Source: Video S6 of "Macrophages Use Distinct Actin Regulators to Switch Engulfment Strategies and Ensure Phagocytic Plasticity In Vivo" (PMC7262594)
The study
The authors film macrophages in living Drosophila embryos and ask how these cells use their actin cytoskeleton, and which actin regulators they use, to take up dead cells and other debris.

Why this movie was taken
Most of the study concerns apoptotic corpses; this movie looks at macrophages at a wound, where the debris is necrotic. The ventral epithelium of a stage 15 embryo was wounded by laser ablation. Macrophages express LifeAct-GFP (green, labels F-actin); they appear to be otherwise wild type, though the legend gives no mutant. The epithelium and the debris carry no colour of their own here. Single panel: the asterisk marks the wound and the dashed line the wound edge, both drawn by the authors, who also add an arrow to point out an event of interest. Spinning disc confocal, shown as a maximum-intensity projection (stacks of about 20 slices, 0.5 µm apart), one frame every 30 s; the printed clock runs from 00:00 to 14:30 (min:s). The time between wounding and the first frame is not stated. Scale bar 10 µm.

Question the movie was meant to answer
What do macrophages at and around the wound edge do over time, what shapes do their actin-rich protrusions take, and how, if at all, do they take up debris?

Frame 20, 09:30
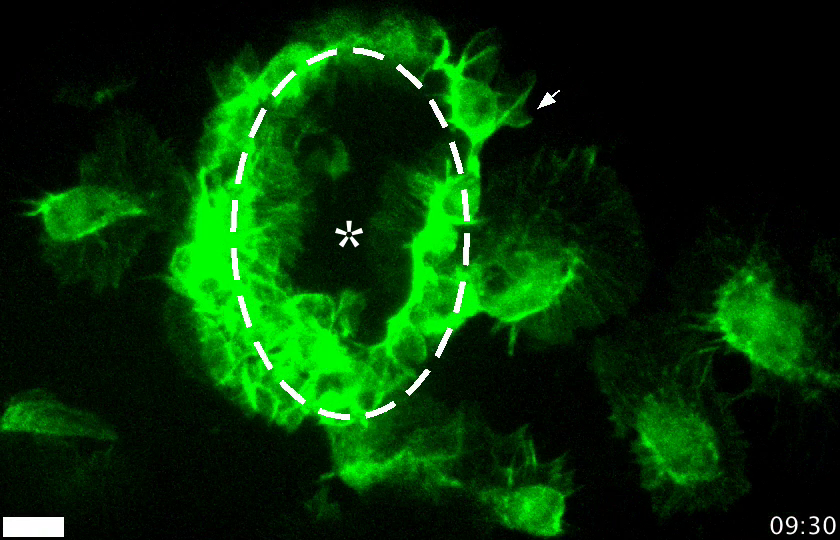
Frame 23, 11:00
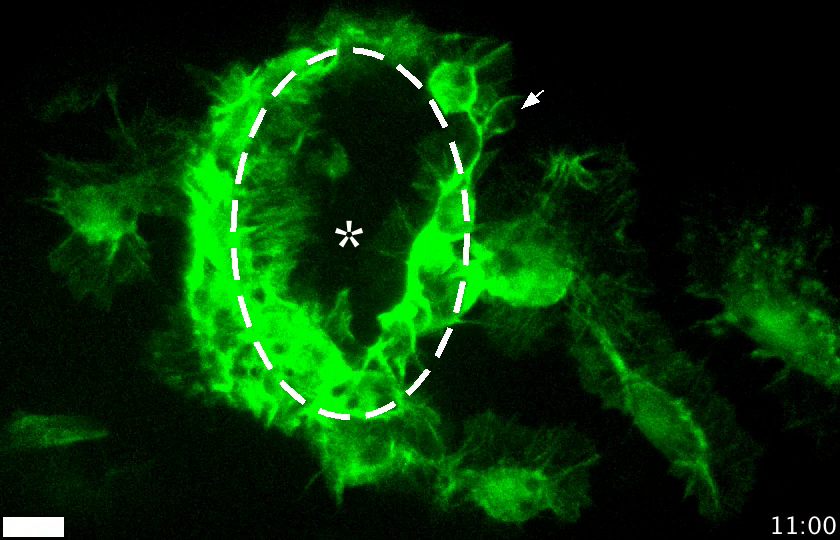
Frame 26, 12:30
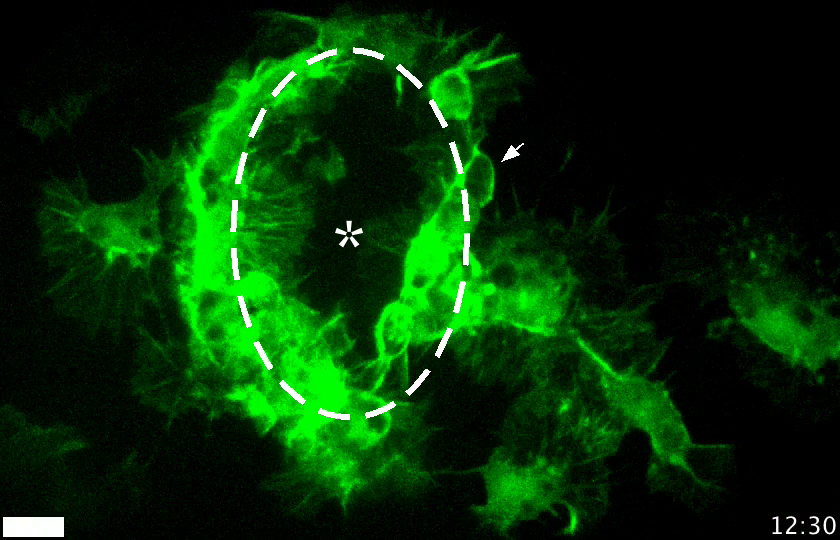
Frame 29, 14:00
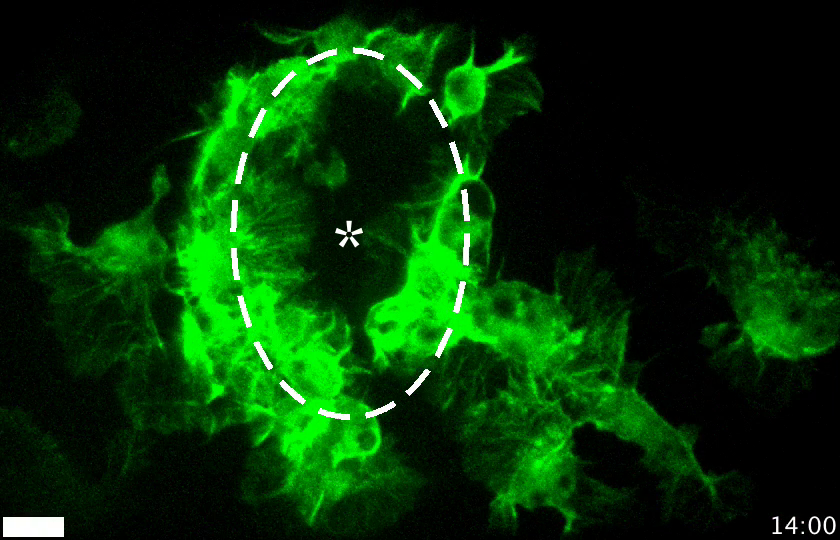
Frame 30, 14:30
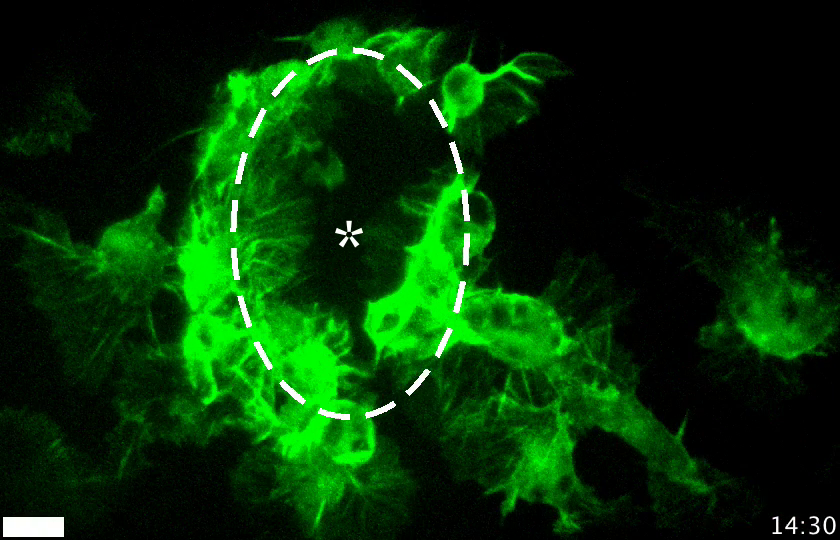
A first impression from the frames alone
The cup appears to close by folding along its own stalk, and a smaller strut and sheet repeat the movement. Seen: a pocket pointing outward at 11:30 becomes a strut with a hanging sheet at 12:00 and a nearly continuous rim meeting the body at 12:30. The rim then becomes a dome by 14:00. A second, smaller strut with a sheet appears near its base at about 13:00 and lies against the body by 14:00. Inference: the stalk forms one wall of the enclosure and the sheet edge forms the other, so sealing happens at the cell body rather than at the distal lip. The repeat suggests a reusable movement, but a fold in a projection can mimic a closed rim.

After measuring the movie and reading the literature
Macrophage's retrieved cup folds shut against its body
At the edge of a wound in a fly embryo, one immune cell draws in an open actin pocket that swings down onto the cell body and becomes a ring that looks closed, but the movie cannot show whether it sealed or caught anything.

The tests that would settle this cannot be run: there are no z-slices, no sealing marker and no labelled debris. What follows is one event in projection.

Macrophages that stay at the wound edge can reach for debris with a filopod carrying a small cup. Where the cup shuts, at its far lip or back at the cell, decides what it can hold on the way. The first reader proposed closure by folding along the stalk at the cell body, repeated by a smaller strut.

The first movement is there. At frames 22-25 the retrieved structure is a sheet with an open outer border. Between frames 25 and 26 its strut swings from 18 to 66 degrees below horizontal and a ring appears, stalk along one side and strut along the other. A ray test finds 5-11 of 24 open directions in the pocket and none in frames 26-30. It passes only just at frames 26-27, and a flood-fill leaks easily there. The ring then moves with the body and rounds up while its interior dims from 73 to 30, outside staying at 1-2.

The repeat is not confirmed. A second strut turns similarly (28, 63, 95 degrees), but it starts where the first rim landed, looks nearly closed only at frame 29 and is open again at frame 30. So 1 of 2 struts ended closed-looking, and the second may be the same veil rolling on.

What is seen is a rotation and a ring. Enclosure in depth, sealing, cargo and driving force are untested. Overlapping processes remain possible, about one in four. The pocket's identity with the earlier arrowed cup is uncertain, since it merged at frames 17-21 with a strut linking two macrophages, and the cup looks loop-like around frames 14-16, so earlier distal closure is not excluded.

Folding was found in 0 of 5 other movies, none of a wound and four only sampled; filopod rings in Videos S5 and S8 look closed at the far end. The paper reports long phagocytic filopods at the wound and its arrow follows this one to the ring stage; text and Figure 4D do not describe how it closes.

The nearest opened paper, PMC8355319, shows ruffle edges striking neighbouring membrane or rolling back onto the plasma membrane in cultured macrophages, with smaller ruffles following near the base. What is left as new is the setting: one apparent case on a retrieved filopod at a wound in a living embryo. A z-stack with a membrane label and labelled debris or dextran would separate a phagosome, a macropinosome and two overlapping processes.

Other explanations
1. Projection overlap of two processes at different depths, no enclosed space (about 25%). For: barely passing upper shoulder at frames 26-27, easy flood-fill leak, saturated body behind. Against: the outer arc stays continuous for five frames, moves with the body and rounds up.
2. The ring belongs to the neighbouring or upper macrophage (about 15%). For: the stalk is continuous with the upper cell until about frame 27. Against: the ring ends on the lower body and moves with it.
What the fold is for (compatible with the favoured geometry, not decided): 3. macropinosome or empty ruffle fold, about 45%: no object is seen and debris is unlabelled; 4. phagocytic cup around an unseen particle, about 45%: the authors read the protrusion as phagocytic and a similar ring is shown at another wound edge (Fig. 4D); 5. neither, a ruffle that later reopens, about 10%: the movie ends at frame 30.
6. Drift: the measurement is weak, but translation cannot give the rotation.

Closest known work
NEAREST: PMC8355319 (opened), lattice light sheet of cultured mouse macrophages. About 88% of macropinosomes form when a ruffle edge collides with the side of nearby membrane or ruffles; about 12% are 'tidal wave' ruffles that roll and fuse back with the plasma membrane; one ruffle area often makes several, from smaller ruffles near the base. Same: a veil edge meeting the side or base, and a smaller sheet following nearby. Left as new: one apparent case in a living embryo, at a wound, on a retrieved filopod; fusion was measured there and not here. It also summarises the tent-pole twisting model (Condon 2018, not opened).
PMC3791455 (opened): a filopodium holds a bacterium, a lamellipodium goes under it and a cup forms. Same: filopod and sheet cooperate. Differs: culture, bacteria, no folding along the stalk.
PMC5962816 (opened): macropinosomes from membrane ruffles in Drosophila embryonic hemocytes after ATP-gamma-S. Same cell type; differs: induced, fluid tracer, no strut geometry.
PMC7262594, the source (opened): filopod cups in Videos S5 and S8 look like closed rings at the distal end of the stalk before they come in.

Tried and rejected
Flood-fill leak threshold: leaks at 81-90 against interior 72-73 in frames 26-27 and 59-85 against 30-50 later; it counts mildly against a strong enclosure. Automatic ring width: failed at frames 28-29, discarded. Frame-11 cup as positive control: not relied on, probably off-centre. Drift: weak measurement, but translation cannot rotate a strut. Same fold in S3, S4, S5, S7, S8: not found. Independent second closure: not upheld, open again at frame 30. Distal closure before retrieval: not rejected; frames 22-25 have open border, but frames 12-21 were not ray-tested and look loop-like around 14-16.

